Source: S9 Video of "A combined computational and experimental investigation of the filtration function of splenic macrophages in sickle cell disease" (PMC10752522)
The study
The authors combine microfluidic experiments with particle-based simulations to study how red blood cells from sickle cell disease patients interact with macrophages under flow, varying oxygen, flow speed, hematocrit, cell aggregation and cell shape.

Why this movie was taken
It is the experimental recording for the low-oxygen condition, paired with a simulation and with a separate normoxia experiment. Human THP-1 cells, differentiated into macrophages with PMA, sit on the bottom of a microchannel (the large cells, radius about 8 to 11 µm). A dilute suspension (hematocrit about 2%) of IgG-treated HbSS red cells flows past at about 150 µm/s near the macrophages. Gas with 2% oxygen is delivered through a permeable membrane; 37°C. Single panel, transmitted light from an inverted microscope, no fluorescent marker. Hypoxic runs lasted under 10 min; frame interval is not stated, and no clock or scale bar is visible in the frames shown.

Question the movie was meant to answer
How do flowing sickle red cells interact with macrophages under low oxygen, and does the number held on them change over time?

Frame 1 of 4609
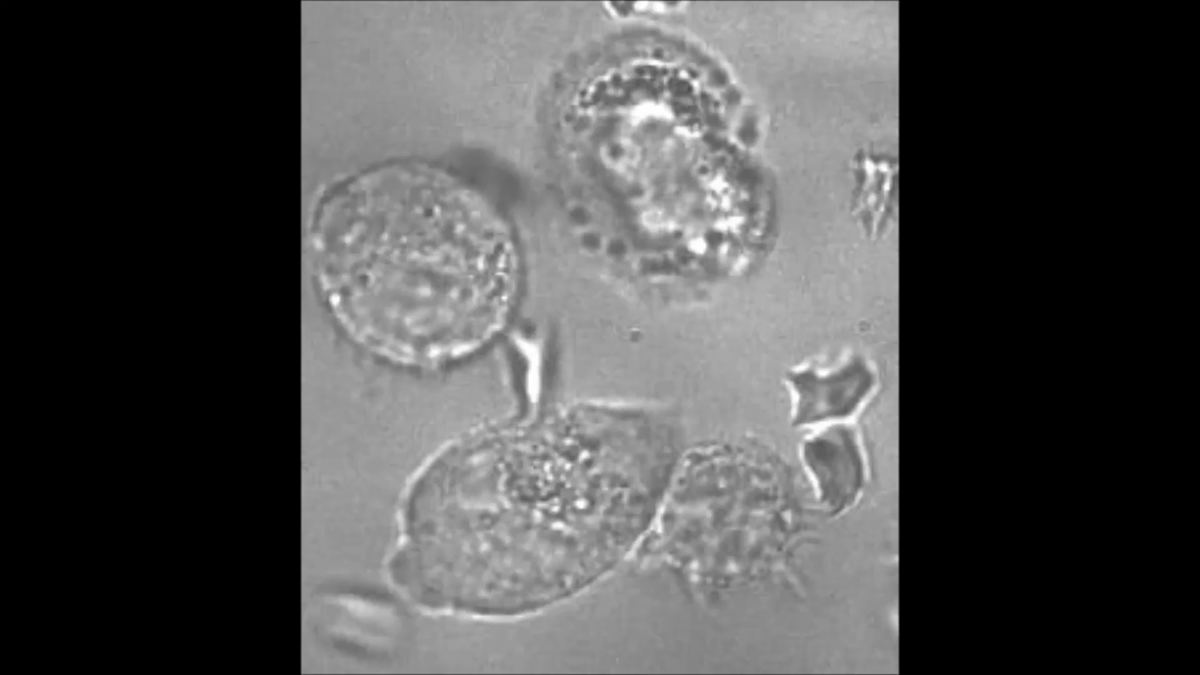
Four THP-1-derived macrophages sit on the channel floor as stand-ins for the splenic red pulp macrophages that clear abnormal red cells. In the body, such macrophages recognise IgG on a red cell through Fcγ receptors, hold the cell and may engulf it. Here the HbSS cells are IgG-treated, and low oxygen adds a second factor: deoxygenated HbS polymerises into stiff fibres that distort the cell and can change its area of contact. The experiment asks whether macrophage adhesion can hold these cells against the drag of flow.

The macrophages are in different states. One is nearly round, while another is spread with a thin margin and many vesicles and granules around a clearer central region, possibly the nucleus. The smallest extends fine processes, either filopodia or retraction fibres.

Several red cells already look sickled. Two angular, pointed cells touch each other, and the lower one reaches the small macrophage's edge, so it may tether its partner. A narrow cell bridges the round and the large oval macrophages, and a spiky one lies apart from them. HbS polymer probably causes these shapes, although irreversibly sickled cells keep theirs even with oxygen. One frame cannot separate firm adhesion from passing contact, or show engulfment.

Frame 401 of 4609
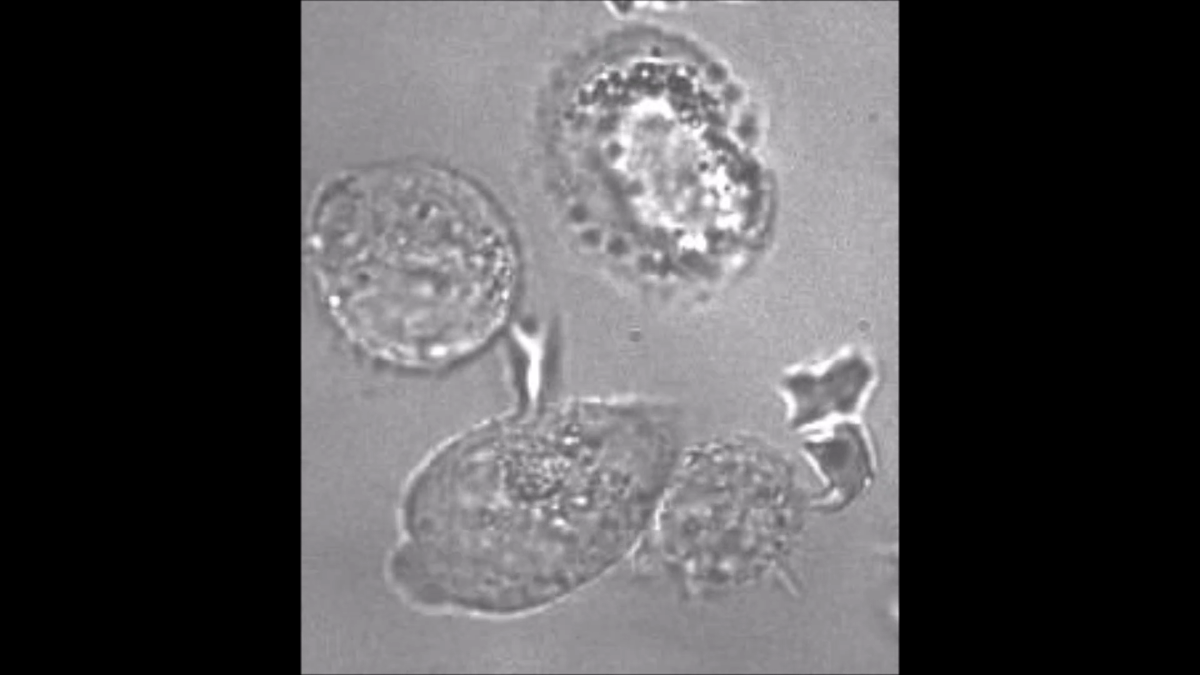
The macrophages hold on to the red cells they already had and capture no new ones. The bridging cell and the angular pair stay in place while other red cells, some distorted and others blurred because they lie above the focal plane, pass without stopping. Persistence against flow argues for firm adhesion in these contacts, though the receptor involved cannot be seen. The spiky cell noted earlier drifts out of view past the spread macrophage by about frame 81, so it was in transit.

The contact on the small macrophage is not rigid. Between frames 321 and 345, the lower cell of the pair swings and then joins the macrophage's edge through a narrow, bent neck, while its partner tilts with it. No passing cell strikes the pair at that moment, so drag probably pivots it around a small adhesive patch and stretches the link, or the macrophage pulls on it. The small macrophage has also lost the two fine processes nearest this link by frame 345, which suggests local retraction, but it keeps those lower on its edge. No engulfment is visible.

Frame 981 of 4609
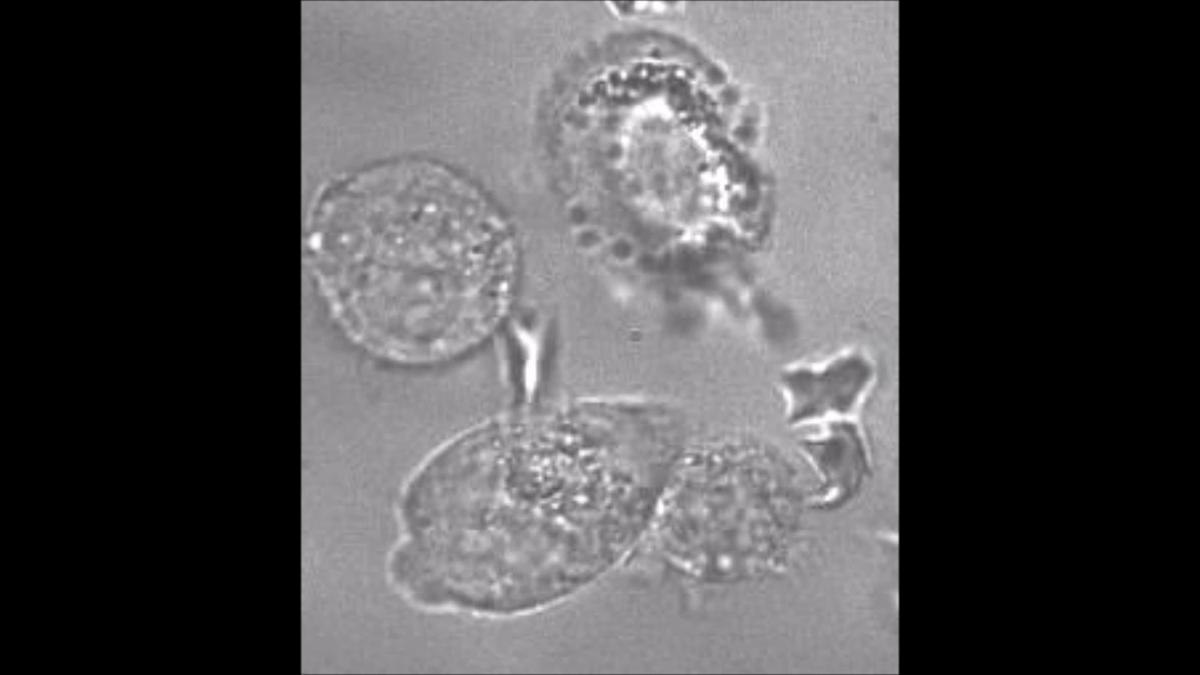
The spread, vesicle-rich macrophage now makes the first new capture seen in the movie. A passing red cell meets its margin at about frame 697, sticks by one end by frame 705, and swings until the rest trails into the channel; it holds that pose to frame 929. Other cells crossing the angular pair and the small macrophage at about frame 785 are gone by 801, so contact alone does not ensure retention. IgG on the red cell binding Fcγ receptors is a likely link, but stiffness and shape could also help by setting how much membrane touches.

A second red cell then reaches the free end of the first at about frame 937. By frame 953 two dark bodies hang side by side at the margin, and both are still there at 981. The newcomer may be stuck to the macrophage or to the red cell already held; its blur, from lying above the focal plane, hides the contact, so it is a candidate rather than a firm capture. The bridging cell and angular pair stay put, and the pair's bent neck holds its form, so that link has reached a stable balance with drag. No engulfment is evident.

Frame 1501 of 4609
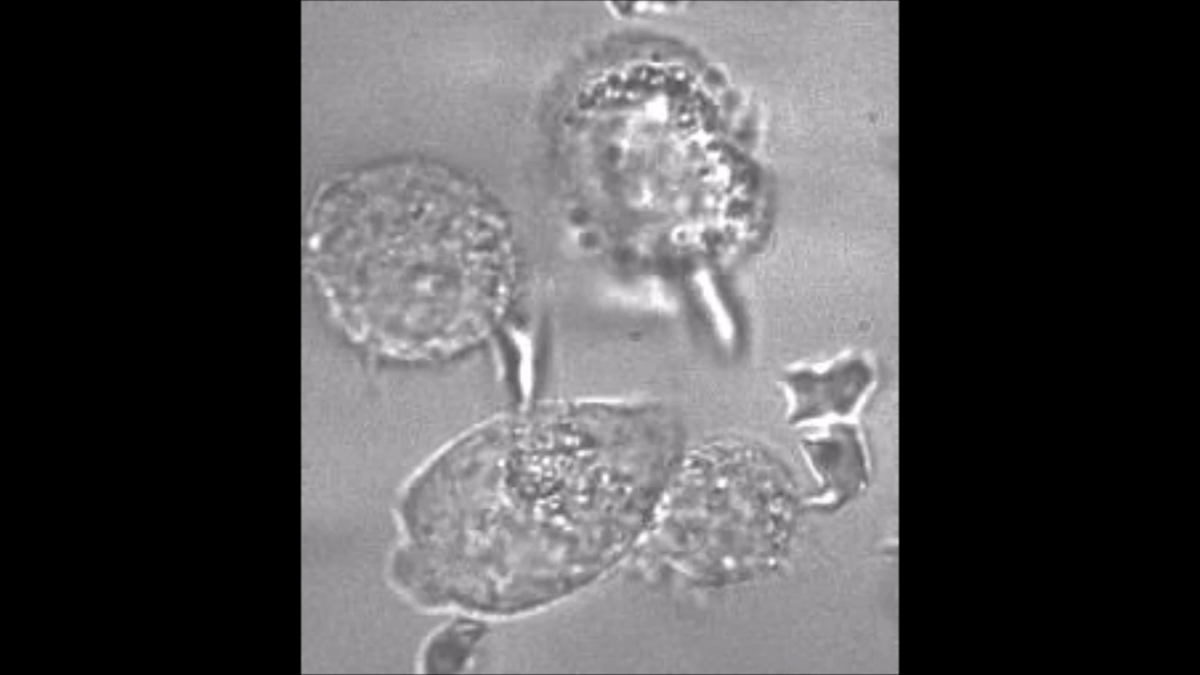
The spread macrophage loses one of the two red cells at its margin and turns the other into a steadier hold. The two dark bodies stay side by side until about frame 1113, so the second one was retained for a while. Between frames 1113 and 1129 one slips away along the margin while the other becomes a narrow, straight rod fixed at one end; which of the two remained cannot be told. From frame 1241 the rod barely moves. Drag probably aligned it while more adhesive bonds formed at its base, and stiff HbS polymer could explain why it stays straight.

Near this contact, the macrophage's granules rearrange, its clearer central region loses definition, and a ring-like vesicle appears. This may be a local cytoskeletal and membrane response to the bound cell, though a focus change could contribute; the rod remains outside, so engulfment is not shown.

The bridging cell and angular pair persist, but the pair's bent neck straightens, so that link still yields. At frame 1501 another red cell slides along the large oval macrophage's lower edge; whether it will be captured is undecided.

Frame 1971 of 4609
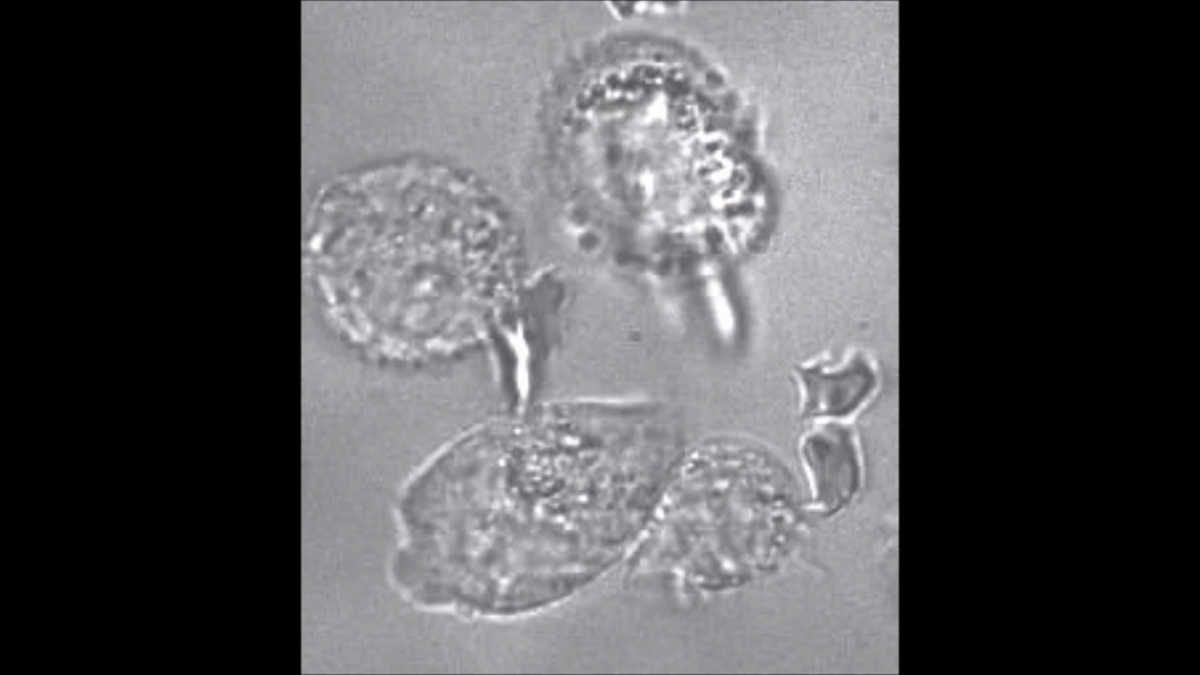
One red cell is now passed from contact to contact until it stops between macrophages. It reaches the angular pair at about frame 1713, slides across the join between its two cells, and leaves by 1793. It then slides along the large oval macrophage's upper edge, pivoting there from 1801 to about 1865, and drifts to the bridging cell by 1937. By 1971 it lies ragged and probably sickled against that cell and the round macrophage. Each contact slows it without holding it, as expected if a few weak bonds form and break, so a brief stay here does not yet prove capture. The red cell that was sliding along the large oval macrophage's lower edge at frame 1501 is gone by about 1529.

The angular pair's tether changes during this visit: by frame 1761 the lower cell is more upright and its neck begins to shorten, and it keeps that pose. The collision probably shifted the pair to a new balance of drag and adhesion without breaking the bonds.

The spread macrophage's rod stays fixed, but its base grows less distinct and its bright length falls by about a tenth. Membrane may be advancing around it, an early phagocytic step, or the rod may be tilting; most of it remains outside.

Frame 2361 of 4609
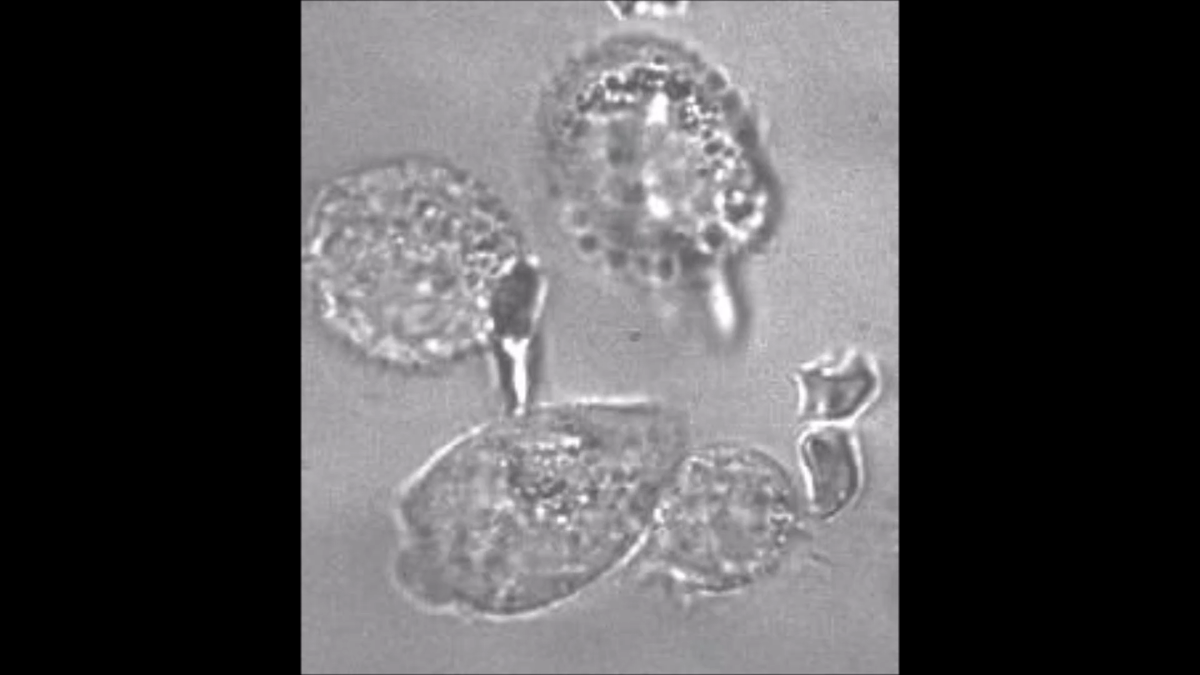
The round macrophage now gains a lasting capture, raising the number of red cells held to five. The ragged cell that had drifted in along the large oval macrophage reorients against the bridging cell and becomes a smooth, dark oval body by about frame 2017, then stays for the rest of the interval. By 2166 it lies closer against the macrophage, suggesting that a loose contact has broadened as more bonds formed. The bridging cell may help by blocking its path or sheltering it from drag. Overlap with the macrophage does not prove engulfment.

The spread macrophage's vesicles become more distinct along its margin, and a large ring-like one forms near the rod by 2361. This fits continuing membrane traffic, although focus may sharpen it. The rod's bright length falls by about a sixth in this interval, its free tip drawing back while its base stays at the margin, so it may be tilting or being drawn inward.

The small macrophage becomes rounder and leaves fine fibres at its edge, probably by contracting, yet the angular pair remains tethered to it.

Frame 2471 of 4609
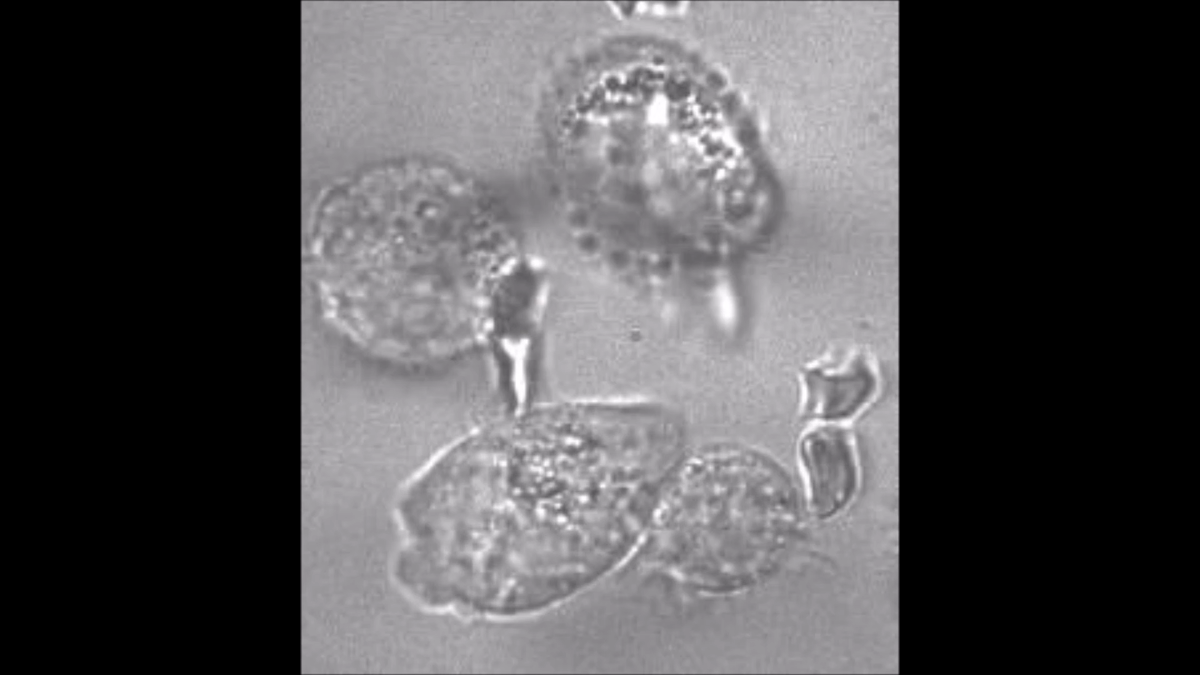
The macrophages are in a holding phase: all five red cells counted so far (the bridging cell, the oval cell beside it, the rod and the angular pair) stay attached, and none is added or lost. Blurred red cells keep passing, including one by the large oval macrophage's margin at frame 2434 and another below the small macrophage at 2453, but neither remains. Supply therefore continues, and what limits capture is probably whether a passing cell comes close enough, for long enough, to form bonds that withstand drag.

The rod keeps nearly the same length and angle through frame 2453, which gives no support over this short stretch to the idea that it is being drawn inward. The spread macrophage's ring-like vesicle also persists. Its sudden fading at 2471 coincides with a broad shadow, probably a red cell passing above, so it should not be read as vesicle fusion or breakdown.

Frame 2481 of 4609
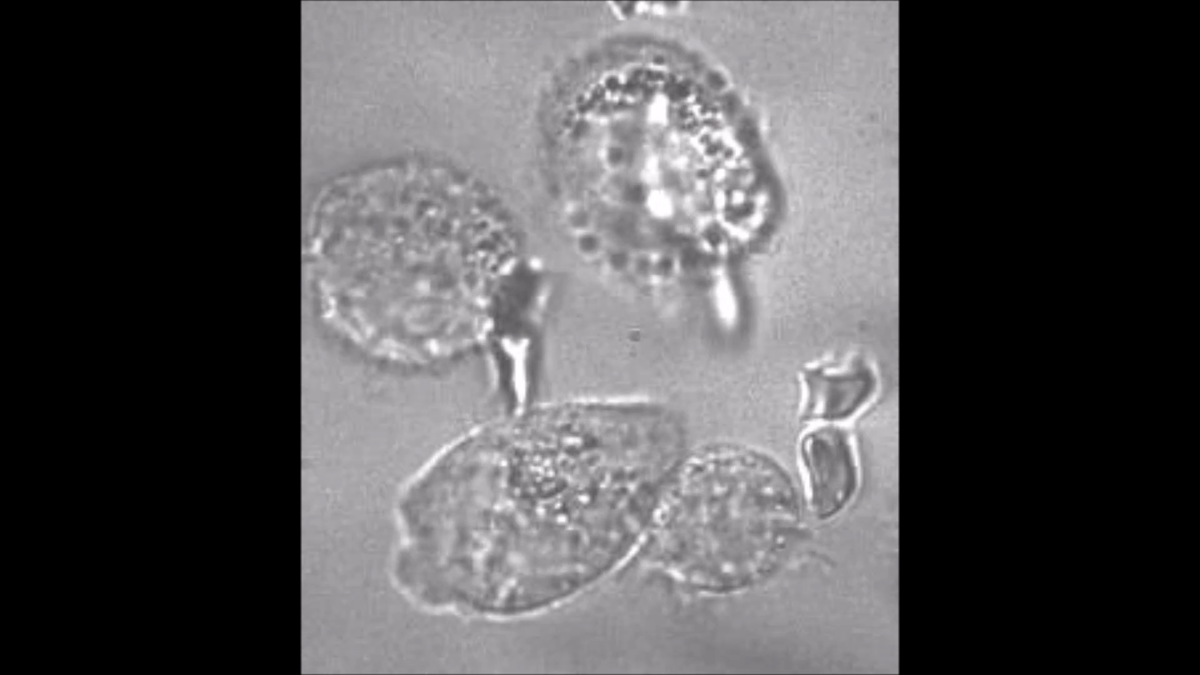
The spread macrophage was not remodelling its vesicles. By frame 2478 its ring-like vesicle, the marginal vesicles and the central bright spots are sharp again in the same places, which supports the earlier reading that a red cell passing overhead had briefly blocked the light. That cell left without being held. It probably travelled too high above the macrophage for IgG on its surface to reach Fcγ receptors, since such bonds need near-direct membrane contact, though a brief touch that failed cannot be excluded.

The rod stayed anchored at the same angle and length as the shadow cleared, so the passing cell neither dislodged it nor visibly added to it. The bridging cell, its oval neighbour and the angular pair also hold their positions, keeping the count at five. This interval is too short to test whether the macrophage is slowly engulfing the rod.

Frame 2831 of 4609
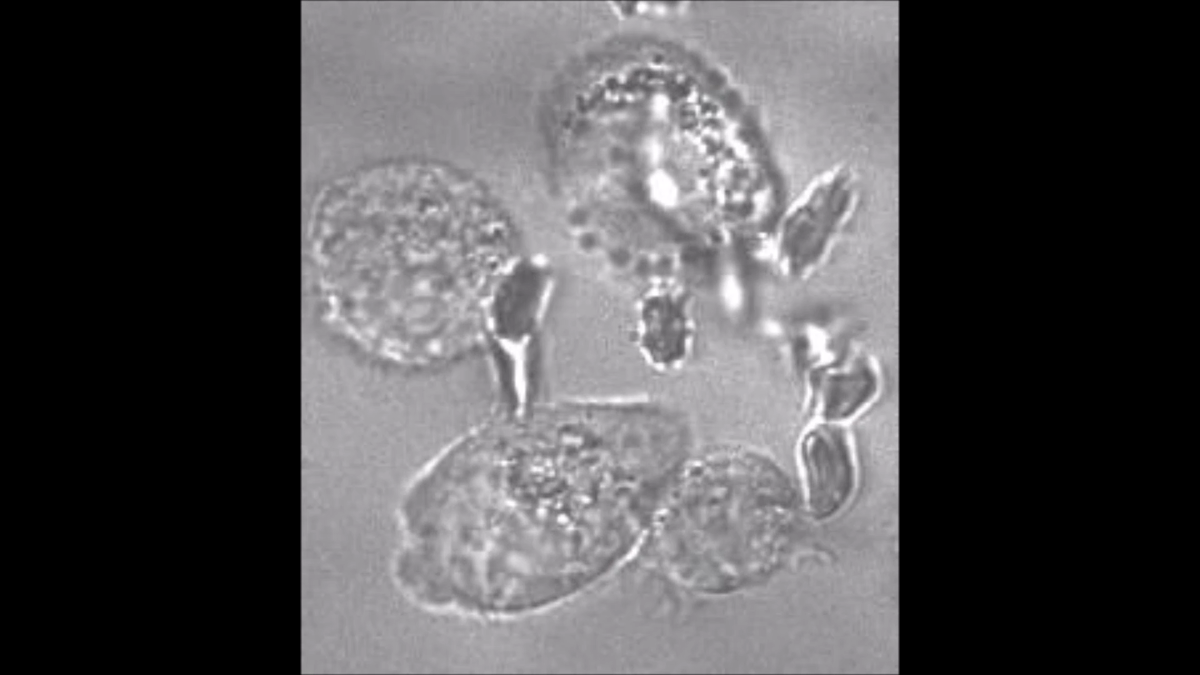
The spread macrophage now makes several low, close contacts with red cells, but none is yet a proven capture. A spiky red cell, followed as one individual, appears beside the rod by frame 2585, reaches it by about 2665, lies under its tip at 2714, and by 2769 is on its other side. At 2831 it sits below the macrophage's vesicle-lined margin. This gradual passage contrasts with the blurred cells seen only once. It suggests slow travel near the floor, perhaps with short-lived IgG–Fcγ receptor bonds forming and breaking, although slower flow there or the rod's obstruction could do the same.

A spindle-shaped, probably sickled cell arrives at about frame 2697, turns its broad side into view and settles beside the macrophage's edge. A small bright body beneath its lower end at 2817 lies between it and the macrophage by 2831, so whether the two touch directly is unclear. Another blurred cell overlaps the angular pair. Clustering suggests that held cells and macrophage edges slow newcomers.

The original five remain attached, with up to three candidates. The rod's bright length falls by about a further fifth as it grows thicker, which fits tilting, although partial uptake could also shorten it. No engulfment is visible.

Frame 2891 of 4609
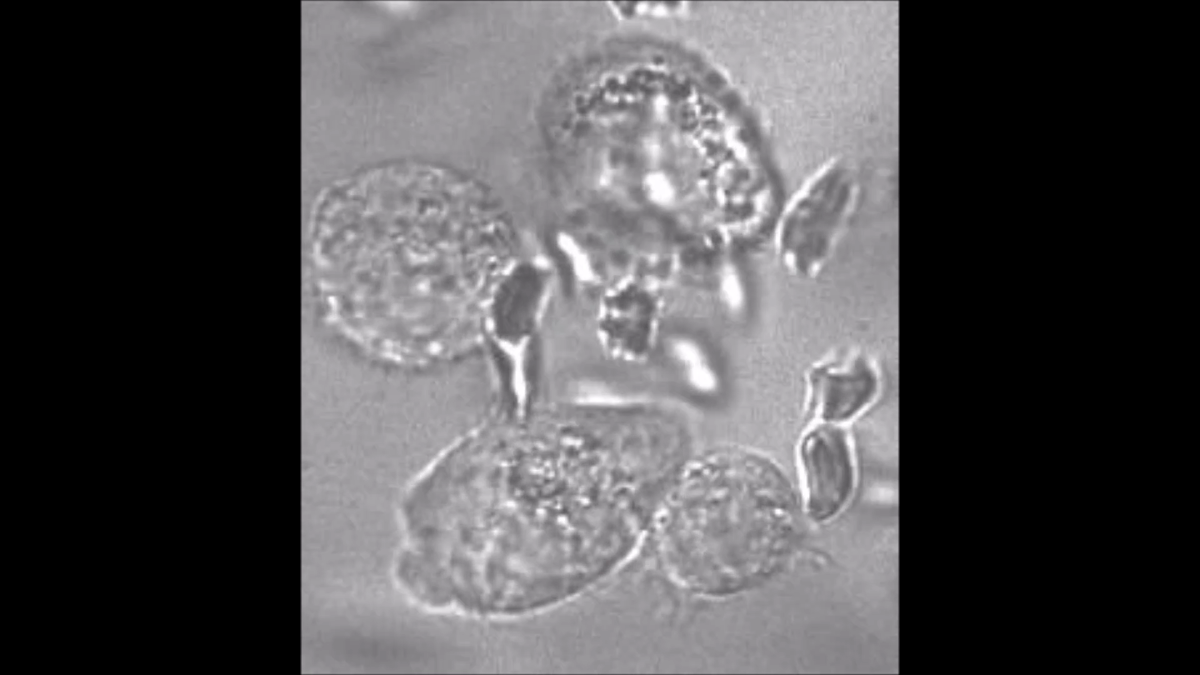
The spread macrophage slows one red cell beside it while its other contacts stay temporary. The elongated cell stays against its margin through frame 2891, shifting only slightly while freer cells travel past, so it is the strongest candidate for a sixth held cell. The bright body between the two is not a tether: it moves across onto the macrophage's edge between frames 2849 and 2873 and can no longer be followed by 2881. It was probably a small red cell or fragment riding up over the macrophage's raised margin, and its disappearance does not show uptake.

The spiky cell still creeps below the macrophage, slowing after 2857, which fits transient bonds or friction near the floor. The blurred cell at the angular pair was only passing: it leaves the pair, crosses the spiky cell between 2861 and 2881, and continues toward the bridging cell. A second passer follows from the pair at roughly twice its speed, perhaps higher in the channel, where flow is faster. The original five remain attached, including the rod.

